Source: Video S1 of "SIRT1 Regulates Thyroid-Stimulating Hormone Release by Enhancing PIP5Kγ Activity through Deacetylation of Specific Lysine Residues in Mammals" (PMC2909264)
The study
The authors ask whether the deacetylase SIRT1 affects the release of thyroid-stimulating hormone (TSH) from the anterior pituitary. They raise or lower SIRT1 levels in primary cultures of rat anterior pituitary cells and examine hormone granules and secretion.

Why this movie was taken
It is one of three live-imaging movies. The other two are captioned as SIRT1-overexpressing and SIRT1-RNAi cells; this one is captioned only as pituitary cells, so it is probably the control, although the caption does not say so. The cells come from adult male rats and were electroporated to express the TSH beta subunit fused to EGFP, which labels TSH-containing granules. They were imaged live at 37°C, 1 day after electroporation, by total internal reflection fluorescence (TIRF) microscopy (488 nm laser), which excites only fluorescence close to the plasma membrane. Single greyscale panel; the signal appears to be shown inverted (dark on light). 15 frames, one every 5 s according to the caption. Scale bar 20 µm.

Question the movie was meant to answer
How do individual EGFP-TSHβ granules near the plasma membrane behave over time in these cells?

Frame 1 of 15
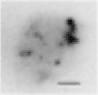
An endocrine cell of the anterior pituitary is storing hormone close to its plasma membrane. In thyrotrophs, the TSHβ subunit pairs with the common α subunit in the ER, passes through the Golgi and is packed into dense-core granules. Motors carry these toward the cortex, where they tether, dock and are primed through SNARE proteins and phosphoinositides. TRH normally triggers their fusion by raising calcium, while a slower basal release continues; no stimulus is mentioned here. Electroporation is not cell-type specific, so this cell may or may not be a thyrotroph.

The experiment asks how long granules stay at the membrane, whether they move along it, and whether they leave. A granule that vanishes could have fused or retreated out of the evanescent field; at one image per 5 s, the brief flash of fusion would often be missed.

At this moment the EGFP-TSHβ store is very uneven. One side of the cell holds a dense, elongated accumulation, while fainter patches and spots are scattered elsewhere over a diffuse haze, probably from deeper or out-of-focus cargo. By the scale bar these patches span several micrometres or more, far larger than a dense-core granule, so they are probably granule clusters. One frame cannot show whether they are docked or moving.

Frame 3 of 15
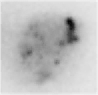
The cell is rearranging its hormone store within seconds, unevenly from place to place. In the large accumulation, EGFP-TSHβ first fills in toward one end while the opposite, broader end narrows; about 5 s later that broader end dims sharply and the first stays strong. The diffuse haze brightens and then dims by less than a tenth over the same steps, so part of the change is shared but the broad end's loss is mostly local. Such loss fits granules moving along the cortex, retreating out of the evanescent field or releasing cargo. No spreading flash is visible to favour fusion, though saturation could hide changes in the densest part.

Across the cell, the elongated cluster condenses toward its inner end and a faint streak breaks into spots. Just outward of these, a spot strengthens for one frame and then fades, probably cargo visiting the membrane. A compact spot near the opposite margin stays within about a micrometre of its place, as if tethered, but loses about a third of its signal, so cargo there may be moving deeper or leaving.

One caution on size: the scale bar makes this cell over 50 µm wide, unusually large for a pituitary cell, so the smaller spots may hold fewer granules than it implies.

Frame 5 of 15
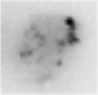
The cell keeps reshuffling its hormone store at the membrane, and part of this is reversible. The broad end of the large accumulation, which had dimmed, regains EGFP-TSHβ within about 5 s while the general haze hardly changes. Released cargo would not return, so granules moving in and out of the evanescent field, or sideways within the cluster, explain this better than secretion. The next fade is different: haze, broad end and far patch dim in the same step, by about a tenth for the haze, so a change in focus, membrane contact or illumination probably contributes. Against this trend, the opposite end gathers into a compact, rounded mass while a thinner waist forms behind it, probably as granules redistribute along the cortex.

Across the cell, the elongated cluster spreads back toward the margin as two lobes, undoing its earlier condensation. The compact spot I called tethered dims, recovers and shifts by roughly half its width while the large accumulation hardly moves, so any tether is loose. A faint new spot strengthens between it and the patch beside the accumulation, probably cargo arriving at the membrane. The diffuse patch at the far end of the cell fades more than the haze does; without a visible fusion flash, retreat and release remain indistinguishable there.

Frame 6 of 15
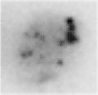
The cell brightens as a whole within about 5 s, so most of its apparent refilling is shared and does not mark hormone moving from one end of the store to the other. EGFP-TSHβ signal rises by about 14% in the diffuse haze and by a similar amount in the broad end of the large accumulation; even the faint glow outside the cell strengthens. A change in focus, membrane contact or illumination is therefore a better explanation than granule exchange between the two ends. Against this general rise, the rounded mass at the opposite end shrinks and the waist behind it fills in by more than the haze, so granules probably spread locally from one into the other, or change depth there.

Elsewhere, the faint spot I read as arriving cargo has nearly gone despite the general brightening, so its stay was brief; no flash shows whether it fused or retreated. A faint spot near the cell centre, present at the start, becomes clear again, and a hazy cluster across the cell resolves into separate spots, perhaps partly from sharper focus. The compact spot near the margin and the two-lobed cluster persist. The spot shifts further the same way while the accumulation stays put, so it moves on its own account. Granule residence and mobility thus vary within this one cell.

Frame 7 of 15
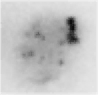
The cell keeps most of its granule clusters in place while its overall EGFP-TSHβ signal drops back by about 15%. In the large accumulation, the broad end thins by about that much, so its loss needs no local cause. The narrow end and the waist hold or gain signal instead, and so become stronger relative to the rest of the cell. Granules there have probably moved closer to the glass or gathered locally; lasting release would not produce this gain.

The patch beside the accumulation loses about half of its signal above the haze within 5 s, far more than the shared dimming. Its cargo could have retreated, joined the neighbouring store or been secreted; no spreading flash favours fusion.

The paired clusters across the cell, the central spot and the compact marginal spot persist, and they shift by about a micrometre in the same direction along with the accumulation. That shared step points to drift or whole-cell movement. It does not explain the compact spot's earlier displacement, which happened while the accumulation stayed still, so that spot remains loosely held. The otherwise stable spacing of the clusters suggests restrained granules, perhaps held by cortical actin or docking proteins. At the far end, the haze extends into a faint band along the margin, probably cargo that is deeper or poorly focused.

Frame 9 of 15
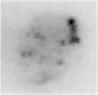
The cell dims most of its large hormone store within one 5 s step, and here much of the change belongs to the store itself. The accumulation first keeps its EGFP-TSHβ and spreads faintly toward the neighbouring patch; then it loses close to a fifth of its signal, most clearly at the waist, leaving a compact mass at the narrow end and a fainter foot at the broad end. The general haze falls by only about 7% in that step, and clusters across the cell and the marginal spot fade too, so altered membrane contact, focus or illumination accounts for part of the loss but not all. The rest could be granules moving deeper, or release, and the arrangement resembles one seen 20 s earlier, which was later filled in again. No spreading flash points to fusion.

The neighbouring patch regains signal and then separates as a compact spot. Its recovery makes secretion an unlikely explanation for the earlier dimming; returning or newly arriving granules fit better. The other main clusters persist, consistent with restrained cargo.

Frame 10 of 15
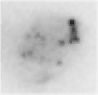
The cell keeps its granule clusters in place but shows about a tenth less EGFP-TSHβ near the glass throughout. The large accumulation has not refilled, but it dims by about the same fraction as the diffuse haze, so this step by itself gives little sign of local loss from the store. Bleaching or a change in focus, membrane contact or illumination is enough to explain most of it. Within the store, the mass at the narrow end and the broad end's foot lose somewhat more than this while the waist between them loses less. Because neither end clearly gains what the other loses, an exchange between them is unlikely here, and granules may simply be shifting in depth.

The neighbouring patch does the opposite, strengthening against the general fall and widening toward the cell interior. Granules probably spread or arrive there; it shows no bright, diffusing cloud of the kind fusion would produce. The paired spots across the cell and the marginal spot hold their positions, shifting by about a micrometre or less and again fitting restrained cargo.

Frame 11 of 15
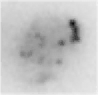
The cell regains signal in its haze, but its large hormone store does not share in the recovery. Diffuse EGFP-TSHβ rises by about 12% within 5 s, probably through closer membrane contact, a focus change or altered illumination, while the accumulation's total stays almost level. The waist darkens modestly, by less than the haze; the broad end hardly changes; the narrow end loses signal, and its densest part shifts slightly toward the waist. Granules may therefore be sliding from the narrow end into the waist, but this is no refilling of the store. Relative to the rest of the cell it holds less near the membrane than before, which keeps deeper retreat, and also release or stronger bleaching of this dense cargo, open.

The marginal spot also grows slightly fainter and more diffuse against the general rise, so some granules there must be shifting locally. The neighbouring patch tightens into a rounder spot without moving away, suggesting that its granules shuffle within a confined area and that its earlier widening was temporary. Across the cell, the paired clusters blur together and a faint spot strengthens just inward of the upper cluster, perhaps cargo approaching the membrane. No spreading flash indicates fusion.

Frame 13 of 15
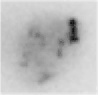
The cell loses several of its long-standing membrane-near clusters within one 5 s step. At first everything dims slightly, the neighbouring patch by more than the rest, while the paired clusters across the cell separate more clearly and the spot just inward of the upper cluster strengthens. Then the pair largely disappears, leaving a faint remnant and a stronger spot nearer the far end, where weak signal had already appeared; the inward spot fades as well. The marginal spot also vanishes, and an elongated EGFP-TSHβ streak appears between its old position and the neighbouring patch. That streak could be the same cargo moving inward, which by the scale bar would need about 1.5 µm/s; directed granules in an insulin-secreting line average about 1.2 µm/s [PMC4195697]. It could also be cargo leaving the patch, which had just extended faintly that way, or new arrivals.

My reading of these clusters as restrained therefore holds only for a limited time. The accumulation meanwhile darkens along its whole length, by about a quarter against some 13% for the haze. Bleaching cannot explain this, so closer membrane contact, focus or illumination probably contributes, with a further local gain in the store. The losses elsewhere run against this general brightening. No spreading flash is visible, so retreat or fusion remains possible.

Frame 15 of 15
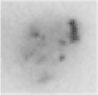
The cell keeps its large hormone store at the membrane while the smaller clusters around it continue to change. The accumulation dims in two successive steps but keeps its length and position. The haze dims in both steps too, though by less. Because the dimming runs along the whole structure, granules shifting deeper, a focus change or bleaching explain it better than release at one site.

The streak condenses within 5 s into a compact spot at its outer end, which then edges away from the neighbouring patch, toward the old site of the marginal spot. This makes cargo leaving the patch less convincing, and wandering marginal cargo more likely. The patch dims and recovers in place.

Across the cell, the spot near the far end is gone after 5 s and weak EGFP-TSHβ signal returns at the old site of the paired clusters, then thins into a faint slanting streak. The pair was therefore not simply lost: its cargo may have shifted and come back, moved briefly out of the evanescent field, or been partly replaced. The upper cluster then sharpens, so the dimming is not uniform.

Over these 15 frames, the large store, the neighbouring patch and the upper cluster persist in changing form, the pair weakens late, some faint spots last only one or two frames, and no fusion is identifiable.

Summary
Pituitary endocrine cells store TSH in dense-core granules, under 100 nm wide in rat thyrotrophs [PMC5086841]. From other work, motors carry these to the cortex, actin and docking proteins hold them there, and calcium triggers SNARE-mediated fusion. TIRF reports only EGFP-TSHβ near the membrane, so a dimming cluster may have moved deeper, moved away, released cargo or bleached. Over 70 s with no stated stimulus, this cell keeps one large store at its margin while smaller clusters change around it. The store rises and falls with the diffuse haze at every step, so much of its apparent swinging is shared by the whole cell. Local changes stand out against this: the broad end dims by 10 s and partly recovers at 15 s, the narrow end gathers at 20 s and spreads at 25 s, the store drops by about a fifth at 40 s, fails to recover with the haze at 50 s, and rises more than the haze at 60 s. By the end the haze has lost about a quarter of its signal and the store over a third. The neighbouring patch halves at 30 s but recovers in place. The paired clusters persist until about 55 s, nearly vanish at 60 s and return weakly at their old site by 65 s. The marginal spot dims and recovers by 25 s, fades from 40 s and is gone at 60 s; a streak nearby condenses into a spot, possibly the same cargo.

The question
The movie answers this partly, for clusters rather than individual granules, which are not clearly resolved. Most prominent clusters remain near the membrane for tens of seconds, shifting only slightly (frames 1–11), as expected of restrained cargo; in unstimulated insulin-secreting cells, about 90% of granules likewise stayed in the TIRF field for 60 s [PMC4195697]. The marginal spot wanders on its own by a few micrometres if the scale bar is right, which is doubtful for a cell that would be about 60 µm wide. Fainter spots come and go within seconds (frames 2, 5 and 12), and several established clusters are lost or displaced in one step (frames 12–13), one of them partly returning (frame 14). The large store, neighbouring patch and upper cluster last throughout. No fusion is identifiable, but the brightening that marks it in insulin-secreting cells peaks within about 1 s [PMC2597054], so 5 s sampling would miss most events. One cell, without the SIRT1 comparison, says nothing about SIRT1.

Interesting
First, the hormone store is concentrated at one margin throughout. In the intact rat gland, granules gather on the side facing a blood vessel and spread more evenly in cells without one [PMC5086841]. The margin here could be a remnant of such a side, or simply closer adhesion or overexpressed cargo in another compartment. Confidence is low. Co-imaging a membrane dye, SNARE proteins, Golgi and ER markers, and endogenous TSHβ would test it.

Second, the store and the general haze brighten and dim together within seconds. I am fairly sure that this part is shared, but unsure whether the cortex moves relative to the glass or focus and illumination vary. The store's extra loss is also unexplained: retreat, release and stronger bleaching all remain possible. Interleaved TIRF and epifluorescence with a membrane marker, focus lock and a fixed-cell control would separate these; adding a calcium sensor would test a link to spontaneous activity.

Third, the patch recovers at the same site, and the pair's site partly does, while the marginal spot leaves, suggesting stable docking sites alongside less stable ones. Confidence is moderate for different residence times, low for special sites. Faster TIRF, photobleaching recovery at the patch, mild actin disruption and a pH-sensitive cargo tag would distinguish tethering, exchange and fusion.

